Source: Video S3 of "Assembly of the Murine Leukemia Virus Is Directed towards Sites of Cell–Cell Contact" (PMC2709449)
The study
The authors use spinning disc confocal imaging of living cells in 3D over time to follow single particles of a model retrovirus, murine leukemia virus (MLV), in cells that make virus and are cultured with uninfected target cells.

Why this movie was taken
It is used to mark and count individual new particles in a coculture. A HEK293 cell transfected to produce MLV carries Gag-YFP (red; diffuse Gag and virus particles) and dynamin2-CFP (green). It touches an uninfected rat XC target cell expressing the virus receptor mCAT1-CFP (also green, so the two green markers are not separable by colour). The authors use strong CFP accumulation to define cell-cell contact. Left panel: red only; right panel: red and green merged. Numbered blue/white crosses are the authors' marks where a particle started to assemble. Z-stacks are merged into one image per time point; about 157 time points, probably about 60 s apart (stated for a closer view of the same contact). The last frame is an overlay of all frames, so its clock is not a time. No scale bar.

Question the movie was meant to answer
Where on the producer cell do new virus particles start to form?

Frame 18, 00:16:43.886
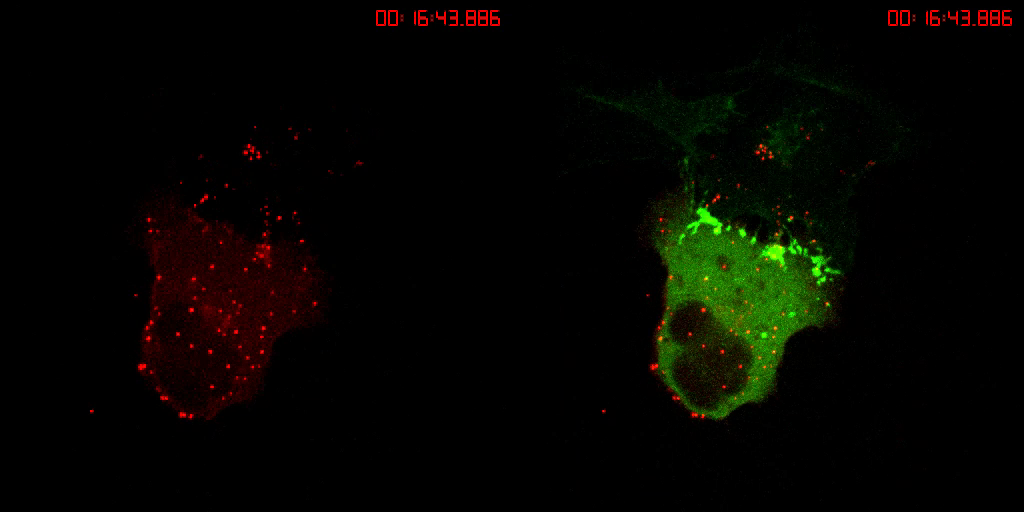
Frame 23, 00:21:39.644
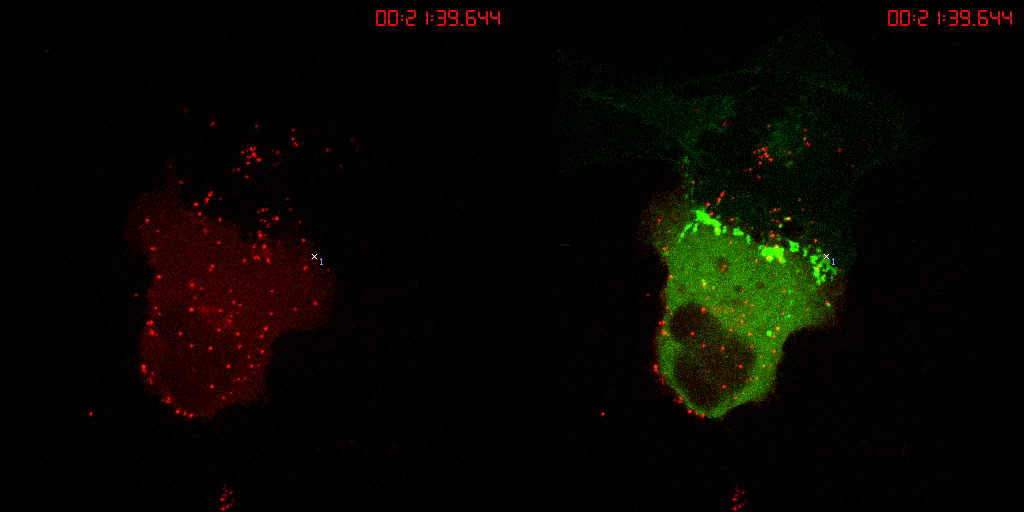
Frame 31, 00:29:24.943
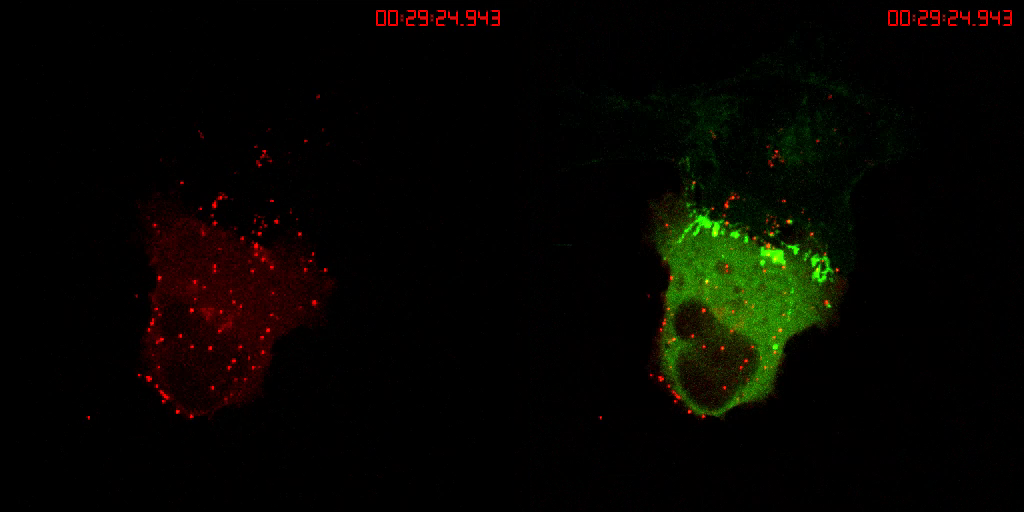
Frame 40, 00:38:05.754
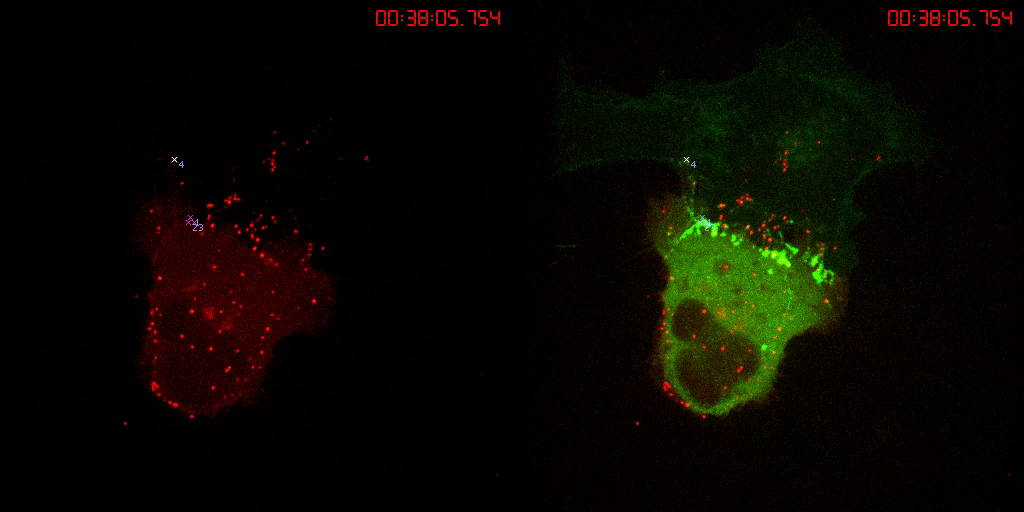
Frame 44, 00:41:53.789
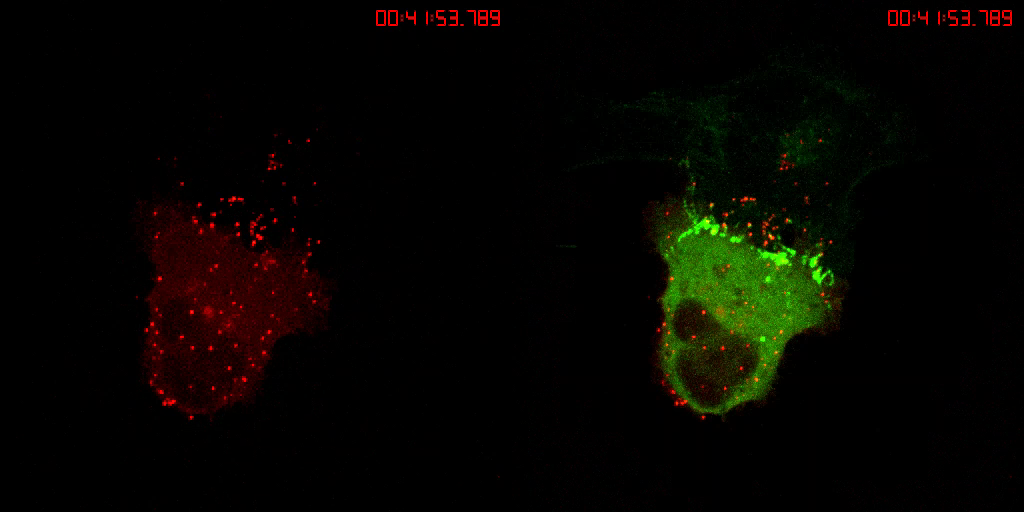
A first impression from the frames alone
New particles seem to start in bursts that switch between the two main hotspots. Seen: the marked starts are clustered in time as well as space. Three fall almost on top of each other at the beaded-strand patch at about 38 min, three at the middle patch within the next 2 to 3 min, two together at the beaded-strand patch at about 54 min, then two at the middle patch at 55-56 min, two more there at about 66 min, and two or three at the beaded-strand end at 70-72.5 min. Inference: a patch may switch transiently into a nucleating state (Env recruitment, lipid or actin change, a nearby bud seeding the next) and then deplete local Gag or cofactors. This would differ from a uniformly raised nucleation rate. The sample is small, and near-overlapping marks could be one spot split in scoring.

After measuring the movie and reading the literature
No clear bursts of virus assembly at hotspots
In one cell, 8 pairs of the authors' 52 new-virus marks share a frame and a spot where about 3 are expected by chance, but this does not extend to the next minutes and the two hotspots do not clearly take turns, so switching bursts are not supported, although truly simultaneous neighbours cannot be excluded.

What could not be tested comes first: start times cannot be re-scored without the raw z-stacks, other cells' start times are not in their movies, and Env and local Gag were not measured. The conclusion rests on one cell and 52 marks.

A virus-producing cell touches a target cell, and most new particles begin along that contact. The first reader saw the start marks arriving in bursts that hop between two patches.

The marks were read correctly. I recovered 52, all in frames 1-76, matching the authors' 44 contact and 8 non-contact events. The quoted groups are there, but the reader left out the first half hour, when the patches interleave.

One result favours the reader. Neighbouring marks share a frame more often than chance: 8 pairs against 2.9 (p=0.008), whichever of seven frames is dropped. Yet marks one to three frames apart show no excess (18 against 17.2), as a patch 'on' for minutes should. Intervals among patch A's 18 marks are not significantly irregular (p=0.074), although triplet bursts would usually be detected. With same-frame neighbours counted once, in data and null alike, space-time clustering disappears (p=0.22-0.69). That step removes real events too, and its interval test cannot see exactly simultaneous bursts (power 0.06). A deficit of neighbours two to five frames apart (12 against 21) was unplanned and could fit a short gap after a start.

Alternation is marginal with all marks (p=0.046; p=0.023) and not significant after de-duplication (p=0.22; p=0.19) or circular shift (p=0.25).

Are overlapping marks one particle scored twice? Mostly not: about three particles follow frame 40, brightening over several minutes, and two follow frame 69, but only one is clear after 57. Assembly takes about 15 minutes, and my detector finds marked particles one frame before to seven after the mark. A shared start frame may thus be partly a scoring choice; that is inference.

Automatic births showed no clustering in S3 or in 0 of 3 other contacts, but recall at patch B was 5/13 and injected pairs were often merged.

The paper lists the event times without a temporal test. Its Fig 12 shows assembly waves of about 11 minutes after a whole contact forms in a COS-1 cell, not switching patches. For HIV-1, repeat budding from one site was rare. What could be new is only same-minute pairing of neighbours, unproven; a switching, depleting patch is not supported.

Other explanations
1. Transient nucleating state with depletion, switching between patches (about 10%). For: zero-lag excess, unadjusted run p=0.046, label permutation p=0.023, 2-5-frame deficit. Against: no 1-3-frame excess; run, label and shift tests p=0.19-0.25 after de-duplication or shifting; early marks interleave. 
2. Neighbouring particles truly start together, without a patch state (about 15%). For: 8 pairs vs 2.9, robust to dropping frames; separate particles at 40, 69 and probably 42. Against: the frame-40 three brighten over several minutes; 57 shows one clear particle. 
3. Chance alone (about 5%): permitted by most tests, but not by the zero-lag one. 
4. One spot split in scoring (about 5% as main cause): fits 57 at best. 
5. Movie artefact: marked frames differ in pixel noise (panel difference about 6 vs 1.5-2), no near-identical frames found; does not explain the authors' own count. 
6. Slow decline, separate from bursts: automatic rising births per 20 frames 17,15,14,14,7,4,0,0 while contact area falls (Table S1) and YFP fades; cause untested.

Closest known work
PMC2709449 (source, opened): the same events and times, plus contact-linked waves with an 11 min assembly phase (Fig 12). Differs: whole contacts in a COS-1 cell, no patch switching. 
PMC2766258 (opened, passages): HIV-1 Gag by TIRF; asynchronous initiation of sites, and multiple particles from one site seen once in several hundred events. Differs: HIV-1, no target-cell contact; does not test neighbouring sites. 
PMC6334456 and PMC8781834 (not opened, abstracts only): Env and Gag at HIV-1 synapses. 
What would be left as new is only the same-minute pairing of neighbours within about 1 um, in one cell and unproven.

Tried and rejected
Fano factors, interval CV, Knox permutations, run tests, circular shift, label permutation, dropping frames, and de-duplication applied equally to data and null. The de-duplicated interval test cannot reject exactly simultaneous bursts (power 0.06). Automatic detection and linking in S3-S6 with recall and injected-pair controls: too insensitive for close pairs. Per-frame crosses in S2, S4, S5, S6: none. Close-ups at 40, 42, 57, 69: 'one spot split' rejected as a general explanation. Near-identical frames: none.

